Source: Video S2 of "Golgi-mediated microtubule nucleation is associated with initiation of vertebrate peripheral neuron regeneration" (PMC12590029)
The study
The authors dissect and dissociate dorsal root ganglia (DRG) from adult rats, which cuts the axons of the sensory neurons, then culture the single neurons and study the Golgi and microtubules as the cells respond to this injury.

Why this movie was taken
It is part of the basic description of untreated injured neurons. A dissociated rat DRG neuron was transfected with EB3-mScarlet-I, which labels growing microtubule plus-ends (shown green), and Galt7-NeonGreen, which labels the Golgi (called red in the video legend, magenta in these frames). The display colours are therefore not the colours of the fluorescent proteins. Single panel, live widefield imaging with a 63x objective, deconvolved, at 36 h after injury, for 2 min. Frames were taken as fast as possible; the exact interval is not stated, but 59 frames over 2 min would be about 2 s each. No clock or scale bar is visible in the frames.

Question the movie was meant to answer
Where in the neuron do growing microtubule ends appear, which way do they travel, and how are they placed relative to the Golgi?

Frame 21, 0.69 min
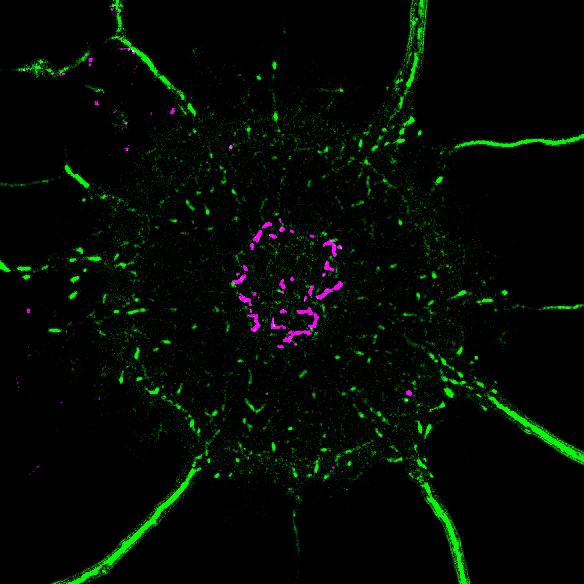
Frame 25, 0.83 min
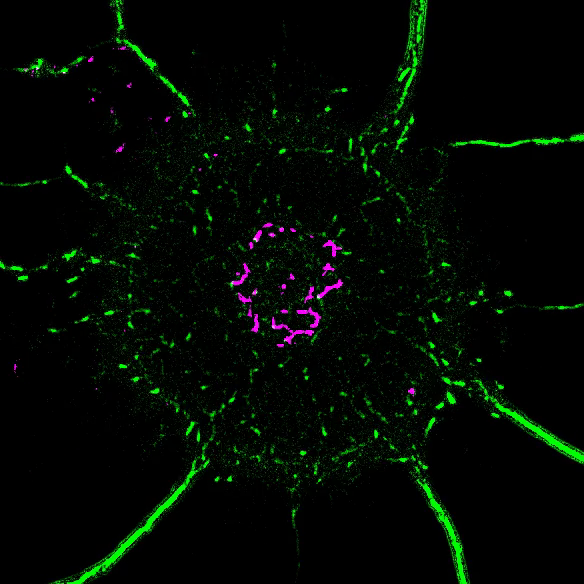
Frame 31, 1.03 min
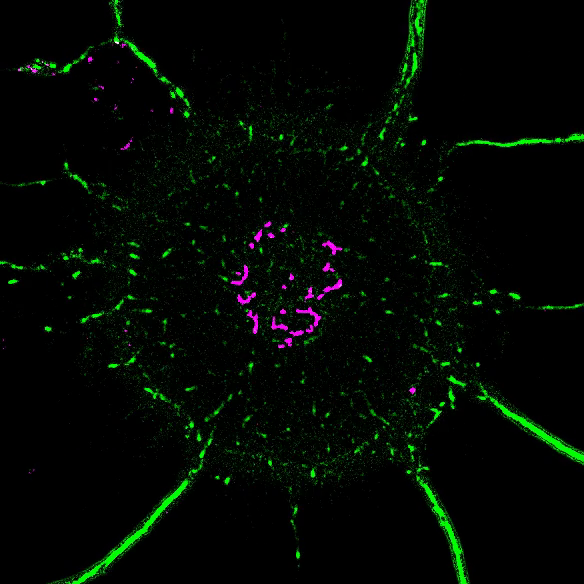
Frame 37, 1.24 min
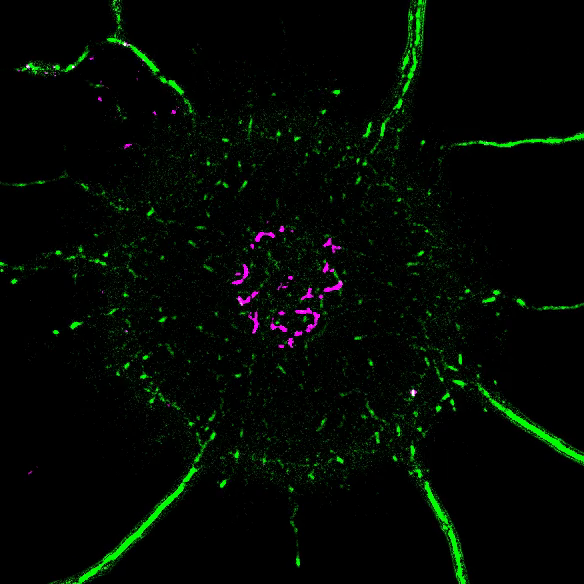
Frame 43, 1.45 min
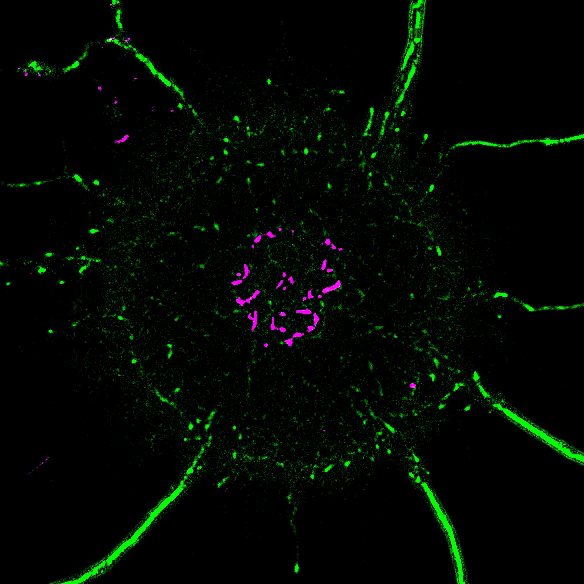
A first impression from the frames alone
Curved EB3 streaks repeatedly become visible from nearly the same cytoplasmic spot and run to one neurite entrance. Frames: the ends of these streaks nearest the cell centre fall at about the same place around 0.72, 1.00-1.07, 1.31-1.45, 1.66-1.76 and 1.83-1.86 min. At 1.00 and 1.41 min two streaks lie together like a narrow arch or fork. The notes describe shared paths but not a shared starting place. Knowledge: repeated ends can come from a nucleation site, from branching off an older microtubule (augmin and gamma-tubulin), or from rescue at a stable lattice patch. Inference: a fixed site outside the Golgi may supply one neurite. The alternative is one curved track that rises into focus there, so ends only seem to begin.

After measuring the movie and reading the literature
A standing bent filament, not repeated microtubule births
In one nerve cell, what looked like new microtubules repeatedly starting from one spot beside an outgrowth is mostly one bent filament that carries the growing-end label in nearly every frame, with a few short movements on it in both directions.

What cannot be tested comes first: the movie has no tubulin channel, no expression measure and no depth information, and the only other EB3 movie is too coarse. The cause of what follows is therefore inferred, from one structure in one cell.

The first reader saw curved EB3 streaks repeatedly begin at one spot outside the Golgi and run into one thick neurite. The streaks exist. A curved arm runs from about (365,397) to the lower-right neurite base, and a dimmer arm completes a narrow arch. Their inner ends do recur in nearly the same place.

The streaks do not come and go as separate births. The right arm is lit over at least 40% of its length in 58 of 59 frames and the left in 53 of 59; the innermost part of the right arm is lit in 55 of 59. An image of the 20th percentile over time, which erases whatever merely passes, keeps the arch. Only 7 and 8 of 360 rotated or mirrored copies of the two arcs are as persistent, and the arms hold their place in all three blocks of the movie. The straight line back to the Golgi is near background.

Motion on the arm is weak. A search for moving ridges found a clear comet elsewhere, with nothing backward, but on the arm found six forward and six backward ridges. Some results lean the other way. Three of the six forward ridges start within 8 pixels of each other near the inner end; each moves only 7-10 pixels and is not followed to the neurite. Two directed tracks start near (370,404), more than most ring sites, although one runs backwards and one begins beside the arm. The named frames are slightly brighter than the others. These leave a small chance of a local source.

The best reading is a standing, bent microtubule or small bundle labelled along its shaft. Its fixed 'start' is its visible end or the place where it leaves focus. Shaft fluorescence is a recognised sign of high EB3 expression: a study of adult rat DRG neurons excluded such cells. That this cell over-expresses is not shown.

The source paper uses this movie for comets leaving the Golgi. Its time projection includes this region without marking it and cannot tell a standing line from repeated comets; the supplement has no EB3 data. Non-centrosomal nucleation by augmin is established in other neurons, but nothing here tests it. What is left is a hairpin-shaped labelled filament in one cell, of low interest, and a caution about reading track ends as nucleation sites.

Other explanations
1. Fixed nucleation site outside the Golgi (about 5%). For: three forward starts within 8 px and the two tracks near (370,404). Against: backward ridges are as many (6 and 6), which suggests these ridges are near the noise level of a beaded line; no start within 10 px of the named spot; none followed from there to the neurite. Closely spaced comets could defeat both methods. No gamma-tubulin or augmin label, so untested.
2. Branching or rescue at several places along an older microtubule, in addition to the best explanation (about 10%). Forward starts at 65-104 px fit, but merging tracks and noise fit too.
3. A track rising into focus at that spot, made of separate comets (about 10%). Would give a fixed visible end, but not signal standing in 58 of 59 frames unless comets follow very closely. The straight line back to the Golgi was near background; only one straight and a few bent extensions were tested.
4. Global focus or intensity flicker as the cause of the apparent reappearance (about 5%): correlation of the right arm with other persistent structures 0.09, left arm 0.16, whole cytoplasm 0.28.
5. Deconvolution or compression artefact: unlikely for the arch, which is curved, moves with the cell and lasts; possible for the fine flicker.

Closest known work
Nearest, opened: PMC12876149, EB3-GFP in cultured adult rat DRG neurons and retinal ganglion cells; it excludes neurons with detectable microtubule-shaft fluorescence as high expressors, and reports 0.09 micron/s in DRG neurites. Same cells and kind of label; no fixed arch described in the passages read. Left as new: only the hairpin shape at one neurite entrance in one cell. Opened: PMC4947180, augmin and gamma-tubulin support non-centrosomal nucleation in neuronal somata and axons; no fixed cytoplasmic spot in the passages read. Opened: PMC6839619, EB-binding ankyrin-G moves from microtubule ends to the shaft of membrane-anchored bundles; different protein and place. Abstract only: PMC8284659, Tau outcompetes Eb1 on axonal lattices; PMC7280784, lattice repair by CLASP and rescue.

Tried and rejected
Repeated starts at one point: 0 of 223 directed tracks start within 10 px of the named spot, though 3 of 6 forward ridges start close together further along. Dim comets from the Golgi: straight extension near background. Comets running round the arch: not evident in kymographs. Global flicker: weak correlations. A first automatic segment list merged ridges and was not used; it was replaced by a separate forward and backward search with a positive control. Greedy tracking is unreliable on a beaded static line, so no claim rests on it alone.

